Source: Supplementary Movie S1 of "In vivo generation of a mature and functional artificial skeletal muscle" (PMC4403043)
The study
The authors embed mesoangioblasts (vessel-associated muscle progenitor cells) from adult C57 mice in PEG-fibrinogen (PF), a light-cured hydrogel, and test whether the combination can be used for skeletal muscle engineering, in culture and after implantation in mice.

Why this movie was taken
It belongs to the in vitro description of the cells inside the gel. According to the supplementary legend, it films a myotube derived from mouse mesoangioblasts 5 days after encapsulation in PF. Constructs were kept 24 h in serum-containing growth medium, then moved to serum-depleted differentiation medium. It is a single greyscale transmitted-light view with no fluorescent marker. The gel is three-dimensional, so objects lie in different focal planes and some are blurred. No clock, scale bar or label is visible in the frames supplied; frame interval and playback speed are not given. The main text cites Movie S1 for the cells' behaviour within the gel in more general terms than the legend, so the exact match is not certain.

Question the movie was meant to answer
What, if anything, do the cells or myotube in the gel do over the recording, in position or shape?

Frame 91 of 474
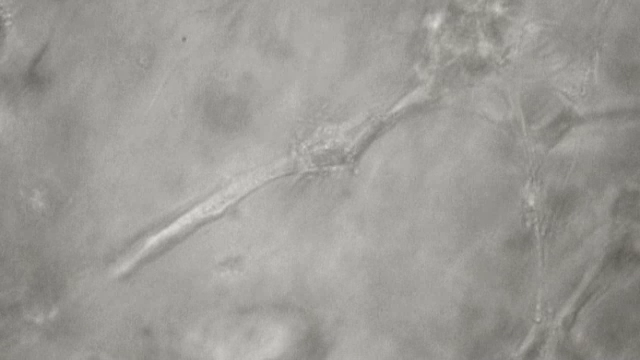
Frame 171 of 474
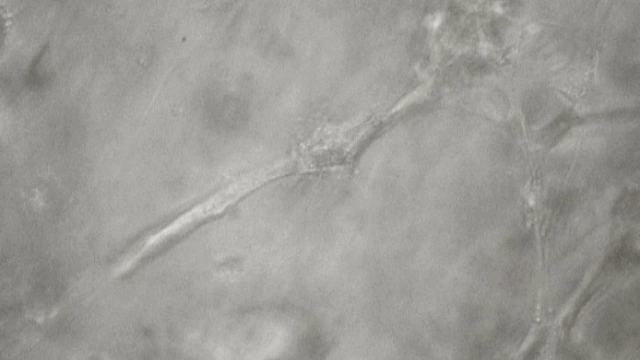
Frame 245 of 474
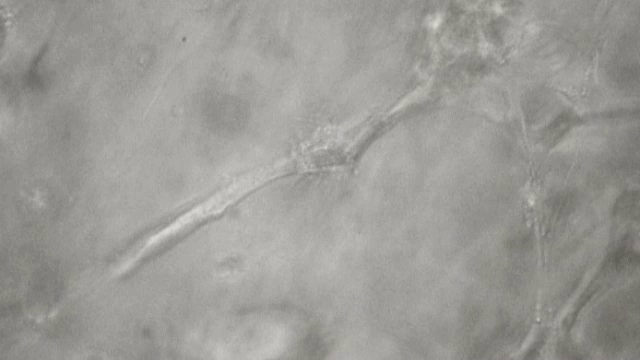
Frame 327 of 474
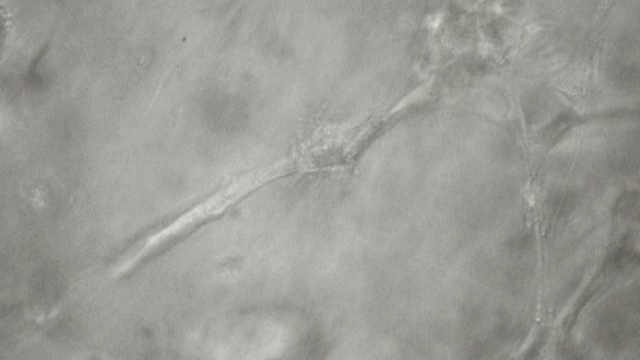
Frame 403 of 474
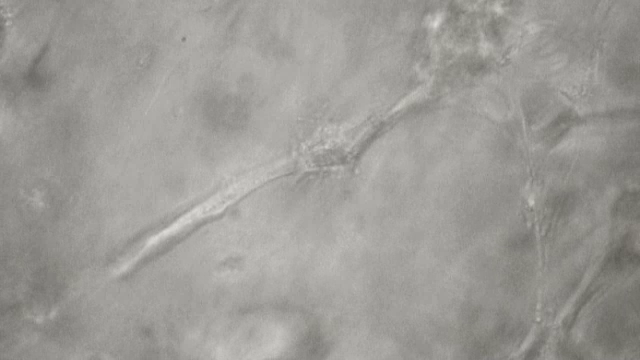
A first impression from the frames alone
The long train seems to start slowly, speed up, then slow before it stops. Seen: peaks near 167 and 181 are about 14 frames apart. They then run evenly at 12 frames, shorten to about 10-12 between roughly 253 and 307, and stretch to 16 before the last twitch at 323. Silence follows until about 443. The kymograph shows the same spacing. Established knowledge: some bursting pacemaker cells fire in a slow-fast-slow pattern when a slow variable (store calcium, calcium-activated K+ current, slow Na+ inactivation) builds up and shuts the burst off. Inference: this myotube may have a pacemaker with a slow internal brake, not a simple clock that is switched on and off. Only one full train is present. The early run was even at 10 frames and did not visibly slow, which is evidence against a general rule.

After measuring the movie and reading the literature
Twitch train jitters; a final slow-down is unproven
A lab-grown muscle fibre twitches 14 times in a row with a slightly uneven rhythm and an unusually long gap before the last twitch, but with one full train it cannot be said that the fibre starts slowly, speeds up and then brakes itself.

The decisive tests - many full trains at a known frame rate, with voltage or calcium recording - cannot be run on this movie. It holds one myotube, one complete train and one run with its start cut off.

The myotube, grown from mesoangioblasts in a hydrogel, twitches by itself. The first reader saw its long train start slowly, speed up and slow before stopping, and suggested a pacemaker with an internal brake.

The twitches are beyond doubt: 21, of which 14 form the long train, peaking at frames 167 to 323 with silence on both sides. The file shows every image twice, so raw peaks move in steps of two frames. I therefore measured between frames. Three parts of the cell agree to about 0.2 frame and sampling error is about 0.37 frame, so the 12% unevenness is real.

Its shape is less certain. Onset intervals are 13.0, 11.1, 12.7, 11.3, 11.9, 12.1, 13.6, 11.4, 9.0, 11.1, 10.7, 11.5 and 14.9 frames. The early part is not even, and by onset a mid-train interval exceeds the 'slow start'. A constant rate beats any smooth trend, and curvature nearly vanishes without the last interval. Against my reading, timing by twitch ends makes the first interval the second longest and gives curvature p = 0.025-0.048, against 0.078-0.088 by onset. The mid-train shortening (p = 0.03) was split after seeing the data.

The firmest feature is the long last interval: longest in all eight timing choices, p = 0.012 if predicted, 0.15 if any position counts. The early run's last interval is also its longest, making 2 of 2 (p = 0.025), though by an amount near timing error. Neither run slows progressively.

The other movies do not settle it. In S2 one fibre bundle has a bout ended by a long silence; its last interval is not its longest, and its restart looks slow only at a low threshold. S3 is an irregular sheet.

The paper reports spontaneous contraction but no timing in the text, legends, figures and review passages examined. Such a myotube in this gel was already filmed in 2012, and grouped spontaneous firing of myotubes is recorded. What is left as new is one interval list.

My reading, inferred rather than shown: a near-threshold spontaneous rhythm with cycle jitter, about 55%. A brake before silence remains possible at about 20%. A driver elsewhere in the moving gel is not excluded.

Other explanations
1. Slow internal brake (store calcium, calcium-activated K+ current, slow Na+ inactivation) lengthening the last cycle. For: last interval longest in 2 of 2 runs of this one myotube (p = 0.025). Against: one step rather than progressive slowing; early-run excess near timing error; S2 bout end is not its longest interval. Mechanism untested. About 0.2.
2. Full slow-fast-slow pattern. For: two longest intervals at the two ends by template (chance 0.013) and by twitch end; the first twitch is smaller and narrower, so edge choice shifts the first interval. Against: by onset a mid-train 13.6 exceeds the first 13.0; curvature rests on the last interval; no start observed in the early run. 1 train. About 0.12.
3. Sampling or encoding artefact. Doubled frames explain the steps of 10-16, but intervals differ by more than the 0.37-frame error and no image is frozen. Dropped images could shorten, not lengthen, an interval. About 0.05.
4. Drift or focus change: rejected; resting noise of the myotube signal is 0.02-0.03 of a twitch.
5. Pull from another contracting cell. With held-out twitches, background gel (0.41-0.72 of its own template), right-hand fibres (0.76-0.78) and the upper cluster (0.95-0.99) move with every tested twitch. The gel therefore moves with the twitches, and a driver elsewhere, including outside the view, is not excluded. About 0.08.

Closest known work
Nearest: PMC3579757 (opened), mesoangioblasts in the same PEG-fibrinogen gel with a movie of a spontaneously contracting myotube; passages found give no interval analysis. PMC5095645 (opened): rat myotubes on electrode arrays fire spontaneous action potentials and synchronous bursts; same kind of grouped activity, no interval-by-position analysis in passages read. PMC4574010 (opened): regular spontaneous contractions of porcine myotubes with movies; no trains measured in passages read. PMC4273590 (opened): fibrillation of denervated fibres through spontaneous Na+ channel activation; different cells. PMC11461784 (opened): repetitive firing in myotonic muscle, BK channels contribute little; different preparation. What is left as new: only the interval list of one train with a long last interval. Older electrophysiology (for example Purves and Sakmann 1974, cited in PMC4273590) was not opened, so absence from print is not shown.

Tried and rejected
Raw peak frames as times (quantised). Polynomial trends (worse than constant). U-shape by thirds (p = 0.12). Serial correlation (0.06-0.10). Frozen images (none). Neighbour regions as independent clocks: repeated with held-out twitches, and plain background moves too, so not independent. S2 and S3 as replicates: my first report said S2 had no silence-bounded bout; it has one, now reported. Power: a U-shape 2 frames deep would be found 67% of the time, 3 frames 90%, so a shallow pattern may be missed.

